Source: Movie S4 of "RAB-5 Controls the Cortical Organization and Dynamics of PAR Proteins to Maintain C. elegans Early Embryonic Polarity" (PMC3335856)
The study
The authors deplete regulators of endocytosis by RNAi (feeding) in C. elegans and test what this does to polarity in the early embryo. RAB-5 is a small GTPase that regulates early endosomes. PAR-6 is one of the anterior PAR polarity proteins.

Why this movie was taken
It is one of a set of films of PAR-6 at the cell cortex, made with and without RAB-5 depletion and in two phases of polarity, establishment and maintenance. This one is a rab-5(RNAi) embryo in the establishment phase. It expresses PAR-6::GFP (shown in grey; bright signal is tagged PAR-6). TIRF microscopy detects only fluorophores within about 200 nm of the coverslip, so the view is of the cortex facing the glass. Single panel, one frame per second, 201 frames (about 200 s if each is one capture), played back at 10 images per second. No scale bar or clock is visible in the frames supplied. Anterior is to the left in the paper's figures; this is not stated for the movie.

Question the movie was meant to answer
How does cortical PAR-6::GFP signal behave over time during polarity establishment when RAB-5 is depleted, and does it differ from control embryos?

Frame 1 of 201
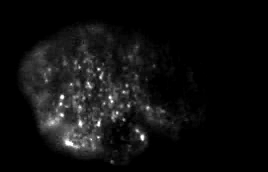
The one-cell C. elegans embryo is setting up its anterior–posterior axis, and the film samples the thin layer of membrane and actomyosin cortex pressed against the glass. From other work, PAR-6 binds the cortex with PAR-3, PKC-3 and CDC-42, partly in clusters. A cue from the sperm centrosome relaxes the nearby cortex, actomyosin contracts away from it, and the resulting flow carries PAR-6 clusters anteriorly while PAR-2 and PAR-1 take over the posterior. RAB-5 normally drives early endosome fusion and cargo sorting. Depleting it tests whether this traffic affects how PAR-6 arrives at, moves along or leaves the cortex.

In this embryo, PAR-6 already occupies the cortex unevenly. Discrete puncta of varied brightness, some merged into larger patches, sit on a weaker diffuse pool across one side and the middle, while the opposite side is nearly empty. The enriched side is probably anterior, so clearing seems to be under way, although poor contact with the glass would also darken that end. The dark inlet cutting into the cell's outline may be a cortical ruffle or the pseudocleavage furrow, where membrane folds out of TIRF range. PAR-6 clusters therefore still form after rab-5(RNAi); one frame cannot show their movement or lifetime.

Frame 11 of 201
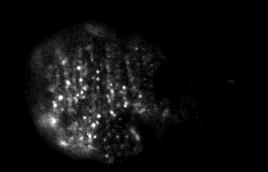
The actomyosin cortex appears to be contracting toward the probable anterior, carrying PAR-6 clusters with it. Over about 10 s, clusters near the furrow and at the edge of the PAR-6 domain shift anteriorly, and the depleted posterior region widens. One bright cluster deep in the anterior barely moves. Motion that fades anteriorly, while the opposite margin moves slightly inward, suggests cortical compression rather than drift of the whole embryo, although changing contact with the glass could account for some of the margin shift.

Several clusters stay recognisable throughout, so these assemblies last at least seconds, long enough to be carried by flow. Others spread into patches or fade, through disassembly, internalisation or leaving the TIRF layer. PAR-6 also becomes arranged in files across the long axis. In other work, compressive flow aligns actin this way near the pseudocleavage furrow; here, shallow membrane folds are another possibility. Cluster transport thus seems to continue after rab-5(RNAi); whether its speed is normal needs the control.

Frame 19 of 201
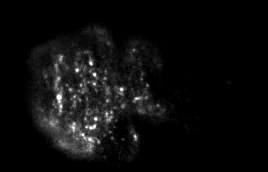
Flow continues to carry PAR-6 clusters slowly toward the probable anterior. Several in the middle of the domain keep their identity while shifting together, anteriorly and slightly sideways, whereas the bright anterior cluster stays almost still, again consistent with compression. The sideways part could be rotation of the cortex or a small movement of the embryo. The posterior edge of the domain does not clearly retreat further.

What changes most is how PAR-6 is arranged. The files in the middle break into scattered puncta within a few seconds, while a new file builds through the bright anterior cluster, across the long axis. Such rapid turnover suggests transient compression ridges or membrane folds rather than a fixed scaffold, though short-lived actomyosin bundles could do the same. Meanwhile, one neighbouring cluster fades and the lobe beside the furrow loses most of its small puncta. Disassembly, internalisation or lifting out of TIRF range could each explain this, so it does not show endocytosis.

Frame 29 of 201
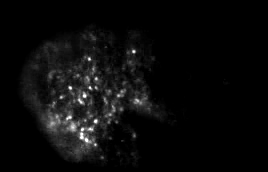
Cortical flow has paused or become too slow to see here. Well-tracked PAR-6 clusters move little along the axis, some drifting slightly back from the probable anterior, and the domain's posterior edge does not clearly retreat. The anterior margin meanwhile spreads outward, reversing its earlier inward movement, so the cortex may be relaxing between contractions, although a flattening embryo would also touch more glass. Earlier compression was therefore not sustained at a steady rate.

Local remodelling continues. The anterior file largely disappears within about 2 s, favouring a transient fold or ridge over a stable scaffold. Its brightest cluster outlasts it but dims markedly without travelling far. Another cluster fades from view, while small mid-domain puncta give way to one bright cluster that persists for several seconds, probably by coalescence, though new PAR-6 binding could contribute. After rab-5(RNAi), then, clusters still both brighten and fade almost in place, but TIRF cannot separate disassembly from internalisation or lifting off the glass.

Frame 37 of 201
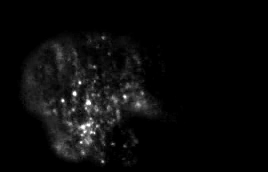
The cortex recoils while it shears sideways. Over these roughly 8 s, well-tracked PAR-6 clusters in the middle and on the far flank travel together across the long axis, toward the flank with the furrow, and also move posteriorly by about half that distance, undoing much of the earlier anterior advance. Relaxation after a contraction would produce such a backward step. Clusters already near the furrow flank move much less, so the sheet converges there rather than shifting as one body. Local actomyosin contraction could produce this. Cortical rotation, known from other work on these embryos, may add to it, as may rolling on the glass.

PAR-6 also becomes more concentrated in fewer places. A few mid-domain clusters brighten while small puncta around them thin out, and an arc of clusters near the flank gives way to a dense group in the last second or two. Merging is likely, though closer contact with the glass would also brighten them. The anterior margin now indents and its diffuse PAR-6 patch fades, suggesting a new ruffle lifting membrane out of TIRF range rather than PAR-6 loss.

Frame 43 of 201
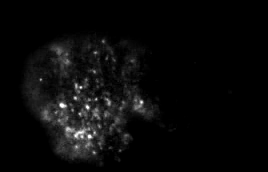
The cortex keeps shearing sideways at a broadly even pace, and anterior flow returns gently across the posterior half of the PAR-6 domain, not only beside the furrow. PAR-6 clusters from the far flank to the mid-domain and the dense group move toward the furrow flank by similar distances, while the cell outline barely shifts. This weakens my earlier emphasis on local convergence and favours cortical rotation or rolling on the glass. Clusters in the posterior half and beside the furrow also slide anteriorly, those deeper in the anterior hardly shift along the axis, and the dense group flattens into a band along the long axis, so axial compression has probably resumed.

PAR-6 assemblies keep changing as they travel. One mid-domain cluster elongates and brightens, then breaks into dimmer pieces within about 2 s. Its anterior neighbour fades and partly reappears, so dimming need not mean permanent loss. A new punctum appears in the cluster-poor anterior and stays nearly still for about 3 s, either assembling there or arriving from the cytoplasm, possibly on a vesicle. PAR-6::GFP alone cannot tell these apart.

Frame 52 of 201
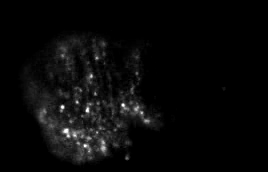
Behind the PAR-6 domain the cortex is now flowing anteriorly, while within it there is little movement along the long axis and only a small sideways drift. A faint lone PAR-6 signal near the presumed posterior pole travels anteriorly, and the other way sideways, several times farther than a typical cluster in the domain. Its smooth path makes a cortical cluster carried by flow likely, and its opposite sideways motion means that uniform rolling of the embryo explains the motion less well than I suggested earlier. The brightest anterior PAR-6 cluster is almost fixed; mid-domain clusters farther from the furrow flank travel up to about twice as far toward it.

PAR-6 is rearranged mostly in place. Files across the long axis return, one narrowing along the domain's posterior edge, while clusters line the furrow margin. Renewed folding or circumferential actin alignment could do this. The dense band breaks into discrete clusters, and puncta in the lobe beside the furrow blur away. The new anterior punctum vanishes within about 3 s, whereas the brightest cluster persists throughout. After rab-5(RNAi), cluster lifetimes therefore vary widely; their route off the cortex remains unresolved.

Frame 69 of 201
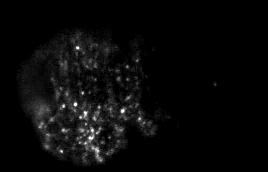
The cortex within the PAR-6 domain stays almost stationary for about 10 s, then seems to resume slow compression. In the last 6–8 s, PAR-6 clusters near the posterior edge move a little anteriorly and the tail beside the furrow retracts, while anterior clusters hardly shift. The lone posterior cluster dims almost to nothing and brightens again farther along the same path, moving anteriorly throughout, even while the domain rests. Flow behind the domain thus continues when the domain itself pauses. Far-flank clusters also drift toward the furrow more than those nearer it, again favouring shear or convergence over rigid rolling.

PAR-6 content changes more than cluster position. One anterior cluster brightens, then dims, as its stationary neighbour peaks a few seconds later. Focus or contact, which may have sharpened puncta generally midway, cannot easily explain these opposite changes, so local exchange of PAR-6 or membrane undulation is more likely. Another cluster fades and recovers almost in place, and a new far-flank one grows over several seconds. The transverse files largely give way to puncta, many gathering near the furrow flank. After rab-5(RNAi), clusters thus keep forming and remodelling.

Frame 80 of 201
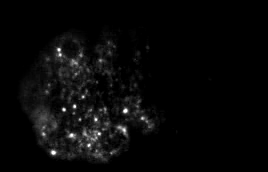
The anterior compression that seemed to resume does not last. Over about 11 s, PAR-6 clusters at the domain's posterior edge and in the tail drift slightly posteriorly. A cluster near the anterior flank moves posteriorly and toward the furrow flank, faster in the last few seconds, while central clusters mainly creep sideways. The lone posterior signal moves anteriorly as it fades, so this is local cortical deformation rather than drift of the whole embryo.

PAR-6 also becomes more focused. Many small puncta dim, especially in the posterior far-flank part of the domain, leaving isolated bright clusters. A diffuse patch at the anterior flank condenses into one compact cluster, probably by coalescence, while the furrow margin brightens and then partly dims.

In the last few seconds, far-flank PAR-6 rearranges around a round dark area. A dimple lifting membrane off the glass is likely; local PAR-6 loss is possible. After rab-5(RNAi), clusters can still concentrate without steady anterior flow.

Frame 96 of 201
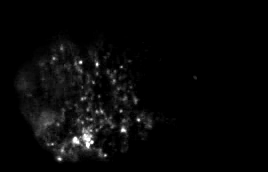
Cortical movement now converges, and PAR-6 concentrates where it meets. Near the furrow flank, scattered PAR-6 puncta condense into one very bright group, mostly in the last 8 s. An adjacent anterior cluster moves slightly posteriorly toward it, as does the bright cluster on the anterior flank. From the other side, the tail beside the furrow shifts a little anteriorly. The lone posterior cluster, still well behind the domain, moves anteriorly steadily and about four times farther than clusters in the domain's posterior part, brightening and fading without being lost. Cortex behind the domain therefore flows toward slower cortex, which must compress.

Local actomyosin contraction probably gathers the clusters. Closer contact with the glass may add to the brightening, but nearby clusters dim meanwhile, so new PAR-6 binding or merging is also plausible. Along the furrow margin, an arc of PAR-6 collapses into a compact cluster.

The far-flank dark circle disappeared within about 3 s, favouring a transient dimple over lasting PAR-6 loss. After rab-5(RNAi), PAR-6 can still coalesce during cortical compression.

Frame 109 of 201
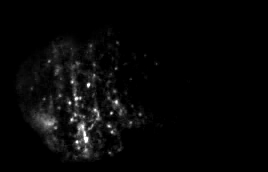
Compression toward the probable anterior resumes, reshaping PAR-6 rather than continuing to concentrate it. The cluster beside the furrow travels anteriorly fairly steadily, a mid-domain cluster moves less than half as far, and those deeper in the anterior hardly shift, so the cortex shortens along the long axis. A faint far-flank punctum behind the domain also creeps anteriorly.

The very bright PAR-6 group merges and elongates for about 4 s, then opens into a triangular mesh of clusters and thin strands, which narrows into a streak across the long axis. In the last 2–4 s, parallel transverse files sharpen elsewhere and a cloud of puncta condenses into a curved chain. Since these files follow renewed compression, circumferential actin alignment or membrane ridges probably shape them.

The gathering seen earlier was thus short-lived: the group dims as it narrows, through dispersal, release or lifting from the glass. The lone posterior cluster flares, then dims sharply within about 2 s, yet stays on the same anterior path and covers about as much ground as clusters in the domain's posterior part. Flicker here means a change in its PAR-6 content or its distance from the glass, not a halt in posterior flow.

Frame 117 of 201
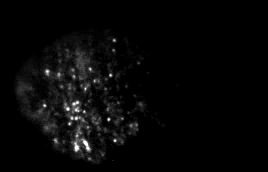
Anterior flow now shows more clearly behind the PAR-6 domain, with sideways motion across the cortex. The lone posterior cluster travels anteriorly for about 8 s, faster than before, and a faint far-flank punctum behind the domain covers nearly the same axial distance. Mid-domain clusters move about half as far or less, and the most anterior hardly advance, so the cortex is probably compressing there. Two separate puncta moving alike make regional cortical flow likelier than the wandering of one particle. Clusters beside the furrow instead slip slightly posteriorly. Nearly all tracked clusters within the domain shift toward the furrow flank, which fits cortical rotation or rolling; rolling alone would not explain the graded axial motion.

The transverse files break up within about 3 s despite continued flow, so compression alone does not maintain them. One mid-domain cluster resolves into two within a ring of discrete puncta, while another dims as it travels. The streak near the furrow flank becomes two bright limbs. After rab-5(RNAi), transport and cluster remodelling thus proceed together.

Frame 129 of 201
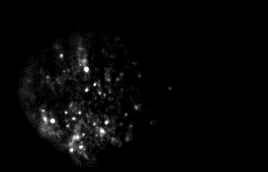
The cortex first shears mainly toward the furrow flank, then advances anteriorly as that sideways motion slows. Two PAR-6 clusters in the domain, one central and one toward the far flank, hold their axial position for about 4–6 s before moving anteriorly. The lone posterior signal moves anteriorly throughout and two to four times farther, so compression of the cortex probably continues. The different timing suggests that sideways and axial motion are partly independent, perhaps rotation plus actomyosin flow, though rolling could still contribute.

PAR-6 also redistributes. The bright limbs near the furrow flank break into puncta within about 4 s, and the dense mid-domain group thins to a few clusters. Meanwhile, a cluster brightens near the anterior flank within about 4 s and lasts to the end, while an older anterior one fades. The far-flank cluster brightens abruptly in the last 2 s beside a re-formed transverse file, so folding or contact could contribute. After rab-5(RNAi), some clusters disperse as others form, without net clearance being evident.

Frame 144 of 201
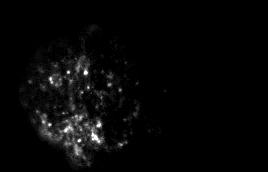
The cortex converges on the furrow flank, and PAR-6 becomes denser there. Two bright clusters at the posterior side of the group move anteriorly, mostly in the first 8–10 s, while the anterior-flank cluster advances less than half as far and far-flank clusters shift mainly sideways toward the group. Local actomyosin compression is likely; closer contact with the glass could add brightness. The lone posterior signal now advances less than those clusters, so its earlier lead was not a lasting feature of the flow.

As the group packs together, a PAR-6-poor gap widens between it and the furrow margin, which keeps an arc of puncta. Cluster transport, membrane lifting or PAR-6 release could open it. Two central clusters and the lone signal nearly vanish midway; signals then reappear farther along their paths, favouring temporary lifting from the glass over loss. A small PAR-6 ring forms near the anterior in the last 5 s, perhaps around a dimple. After rab-5(RNAi), flow can still gather clusters locally.

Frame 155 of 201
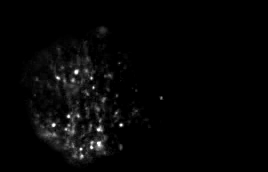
The cortex now shortens along the long axis from both ends. The lone posterior signal and a cluster behind the domain move anteriorly, while anterior and far-flank PAR-6 clusters move posteriorly at least as far and the anterior margin draws inward. The bright clusters near the furrow flank between them hold their axial position and slide mainly sideways. Anterior clusters show little of that sideways motion, so neither rigid rolling nor whole-embryo drift fits well. A contraction pulling on both sides is probable, although reduced contact could contribute to the margin change.

The PAR-6 gathered near the furrow flank does not stay packed. Its haze of puncta thins over several seconds, leaving discrete clusters, as parallel transverse files sharpen late in the interval; compression probably aligns actin or ridges the membrane again. The small ring collapses into one persistent cluster within about 5 s, while the arc along the furrow margin largely disappears. After rab-5(RNAi), several clusters outlast this reorganisation, so they can be carried while PAR-6 around them redistributes or lifts off the glass.

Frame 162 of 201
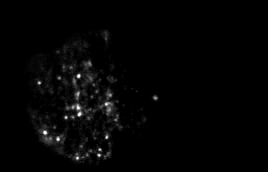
The cortex stops shortening uniformly: it appears to stretch near the furrow flank while still converging in the centre. Two PAR-6 clusters at the anterior flank reverse to move anteriorly and outward, fastest in the last 2–3 s, whereas a cluster near the furrow slides posteriorly and outward. The dense group between them shifts toward the flank and loses its haze, leaving discrete puncta around a PAR-6-poor gap. Stretching probably dilutes the PAR-6 there, though membrane lifting or release could contribute.

A central cluster barely moves as far-flank clusters creep toward it, and PAR-6 condenses into a bright knot and short transverse file in the last 2 s. The earlier parallel files had mostly broken up by then. Opposed movements on the two sides suggest shifting actomyosin contraction rather than rigid rolling. The lone posterior signal still advances anteriorly, mainly late. A far-flank anterior cluster also brightens and persists, so after rab-5(RNAi) PAR-6 assemblies still intensify outside the gathering centre.

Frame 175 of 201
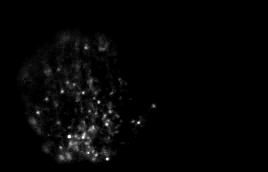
The cortex now slides sideways toward the furrow flank beneath an almost fixed outline on that side. PAR-6 clusters from anterior to posterior in the domain travel broadly similar distances, fastest in the first 9 s or so, and several vanish at the furrow-flank margin. If the cell is about 50 µm long, this is roughly 10–17 µm/min, well above the 1–2.5 µm/min of chiral cortical flow measured in untreated embryos [PMC4269833]. In that work the anterior and posterior halves also move in opposite directions, whereas here the lone posterior cluster moves the same way as the domain. Rolling of the embryo is therefore the likelier main cause, carrying PAR-6 off the glass. The lone cluster shifts about half as far, so the motion is not purely rigid.

After a slight anterior start, the anterior and central clusters drift posteriorly, while those near the furrow hold their axial position, so convergence continues without net anterior flow. The anterior margin spreads meanwhile, probably through greater contact.

The central knot breaks up within 2 s. The PAR-6-poor gap fills with puncta, mostly in the last 4 s, though its bordering clusters approach only slightly; regained contact or new binding therefore seems likelier than compression, weakening my earlier idea of dilution by stretching. Behind the domain, a faint patch brightens into a cluster, so PAR-6 can still assemble there after rab-5(RNAi).

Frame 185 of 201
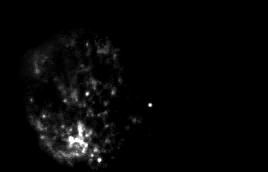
The cortex stops sliding sideways and shortens along the long axis again, converging on the PAR-6 group near the furrow flank. Over about 10 s, clusters at the anterior flank and in the centre move posteriorly, the nearby margin draws inward, and the bright cluster beside the furrow moves steadily anteriorly. The lone posterior signal advances half as far and a cluster at the domain's posterior edge stays put, so the pull is probably local actomyosin contraction.

PAR-6 concentrates there quickly: bright clusters emerge from the haze within 2–5 s, then join into a branched network. The group compacts only modestly, so new binding, merging or closer contact probably adds brightness. Meanwhile, many posterior-edge puncta fade, and the cluster I cited behind the domain dims to a diffuse patch within 2 s, weakening it as evidence of lasting assembly. A far-flank dark circle reappears, probably a dimple, and the furrow margin notches inward. After rab-5(RNAi), PAR-6 thus still gathers repeatedly in contractile episodes.

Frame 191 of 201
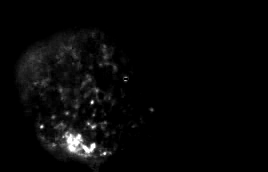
The cortex stops converging along the long axis and slides sideways toward the furrow flank again. Anterior-flank, central and furrow-side PAR-6 clusters travel similar distances that way; the lone posterior signal goes about half as far and dims. Axially, the central cluster creeps posteriorly while the anterior-flank one slips slightly anteriorly. Cortical rotation or rolling, with some shear, is the likelier cause.

PAR-6 still packs more tightly near the furrow flank. The branched network's upright limb shortens toward a slower base, closing into a compact lattice over about 4 s. A separate cluster slides in and joins a strand in the last second or two, forming a V. Axial contraction, emphasised earlier, is therefore not needed throughout; transverse compression may suffice, with contact or new binding adding brightness.

The furrow-margin notch fills and diffuse PAR-6 signal spreads outward at the far-flank anterior margin, while the margin nearer the furrow flank indents. Changing contact explains this better than PAR-6 recruitment or loss.

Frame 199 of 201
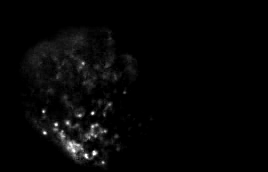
The cortex keeps sliding toward the furrow flank with almost no net movement along the long axis. PAR-6 clusters on the far flank travel about twice as far as those in the dense group or at the anterior flank, with central clusters between. The cortex is thus narrowing transversely, probably by rotation or rolling combined with contraction. The lone posterior signal now moves nearly as far as central clusters but dims.

The dense PAR-6 group first fuses into a solid mass, then within about 2 s dims and opens into a band of discrete puncta along the flank margin. Nearby isolated clusters stay bright, so defocus alone is unlikely; dispersal, release or local lifting fits, as that margin straightens and draws inward. Transverse compression therefore cannot be enough to keep PAR-6 packed, as I implied.

Elsewhere puncta join into a branched ring mid-domain, and a lobe with a notch appears on the far flank, perhaps a new ruffle or furrow. After rab-5(RNAi), clusters still gather and disperse; only the control can show whether this is altered.

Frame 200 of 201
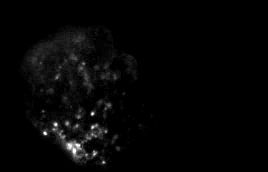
The cortex barely moves in this one second: the brightest PAR-6 clusters, central and anterior, hold their positions almost exactly. That makes it easier to see PAR-6 signal change without transport. One compact anterior cluster fades almost completely while two bright neighbours keep their intensity, and two clusters at the posterior side of the dense group also dim. A general loss of focus cannot explain such selective changes. Local membrane lifting is likely, and rapid disassembly or departure on a vesicle is possible. In other cells, forming an endocytic vesicle usually takes many seconds, so fading this fast is weak evidence for internalisation by itself.

The dense group near the furrow flank sharpens into a few bright foci, so its recent dimming need not have meant lasting PAR-6 loss. A thin file now links it to the mid-domain ring, perhaps along a cortical ridge or actin bundle. With a one-frame interval, any of these changes could still be flicker.

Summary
PAR-6 binds the one-cell embryo's cortex partly as clusters. From other work, actomyosin contracting away from the sperm cue carries these anteriorly [PMC5563072]. In this rab-5(RNAi) embryo, PAR-6 is already enriched on the probable anterior side at the start. Two regions then behave differently. Behind the domain, one posterior cluster, detected at about 10 s and followed with gaps when it dims, moves anteriorly almost continuously from about 45 to 160 s, crossing about a third of the cell's visible length before stalling at the domain's edge. Within the domain, axial flow is intermittent: anterior over the first 20 s, a posterior recoil with sideways shear around 25–37 s, a brief return to about 43 s, little net advance to 80 s, convergence near the furrow flank by 96 s, and renewed anterior flow around 100–140 s. From about 145 s the anterior cortex instead moves mainly posteriorly, alternating with fast sideways sliding. The posterior edge of the domain retreats by roughly a fifth of the visible length, and discrete PAR-6 puncta fall by about half, although rolling, changing contact with the glass and bleaching contribute uncertainly. Throughout, clusters appear, merge, split, dim and recover, some within 2–5 s and others lasting tens of seconds.

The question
After rab-5(RNAi), PAR-6 still forms cortical clusters, stays asymmetric and is carried anteriorly by flow that is faster behind the domain than within it. If the cell is about 50 µm long, the posterior cluster travels at roughly 9 µm/min, within the range published for normal posterior flow, which peaks near 9 µm/min [PMC13630317]. The wild-type establishment film (Movie S1) shows the same basic behaviour: clusters move anteriorly with more net travel toward the posterior, and a trailing cluster covers about a third of the visible length in 200 s. RAB-5 depletion therefore does not abolish cluster formation, transport or turnover.

The two embryos do differ. Wild-type clusters swing back and forth together along the axis about every 44 s, whereas this embryo has weaker axial swings with no clear rhythm. Wild-type puncta change little in number and stay mostly discrete, while here they become fewer and twice pack into a larger bright mass (frames 91–110 and 181–200). With one embryo each, and unknown differences in mounting, exact stage and display scaling, none of this can be assigned to RAB-5. Fading in TIRF does not distinguish internalisation from disassembly or lifting off the glass, and depletion was not measured here.

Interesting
First, PAR-6 repeatedly lines up in files across the long axis, then breaks up within seconds (frames 11–29, 101–117, 148–162), most strongly during anterior compression. Other work finds that compressive flow aligns cortical actin bundles across this axis [PMC13630317], but membrane folds alone can mimic enrichment of membrane-bound proteins [PMC6679585]. I am confident of the files, not their cause. Imaging PAR-6 with an actin marker and a membrane dye would separate these.

Second, clusters gather near the furrow flank and disperse, sometimes without anterior flow. Pulsed contraction could concentrate them, but contact may add brightness; confidence is moderate. Two-colour imaging with NMY-2, and acute myosin inhibition, would test this, with several control embryos to show whether the large masses are unusual.

Third, the cortex slides toward one flank, fastest around 160–172 s and 184–196 s. This is several times faster than published chiral flow, whose two halves also turn in opposite directions [PMC4269833], and here the posterior cluster moves the same way as the domain in these episodes. Rolling of the embryo is the likelier main cause, though unequal speeds show that the cortex also deforms. Tracking yolk granules and eggshell marks alongside the cortex would distinguish them.

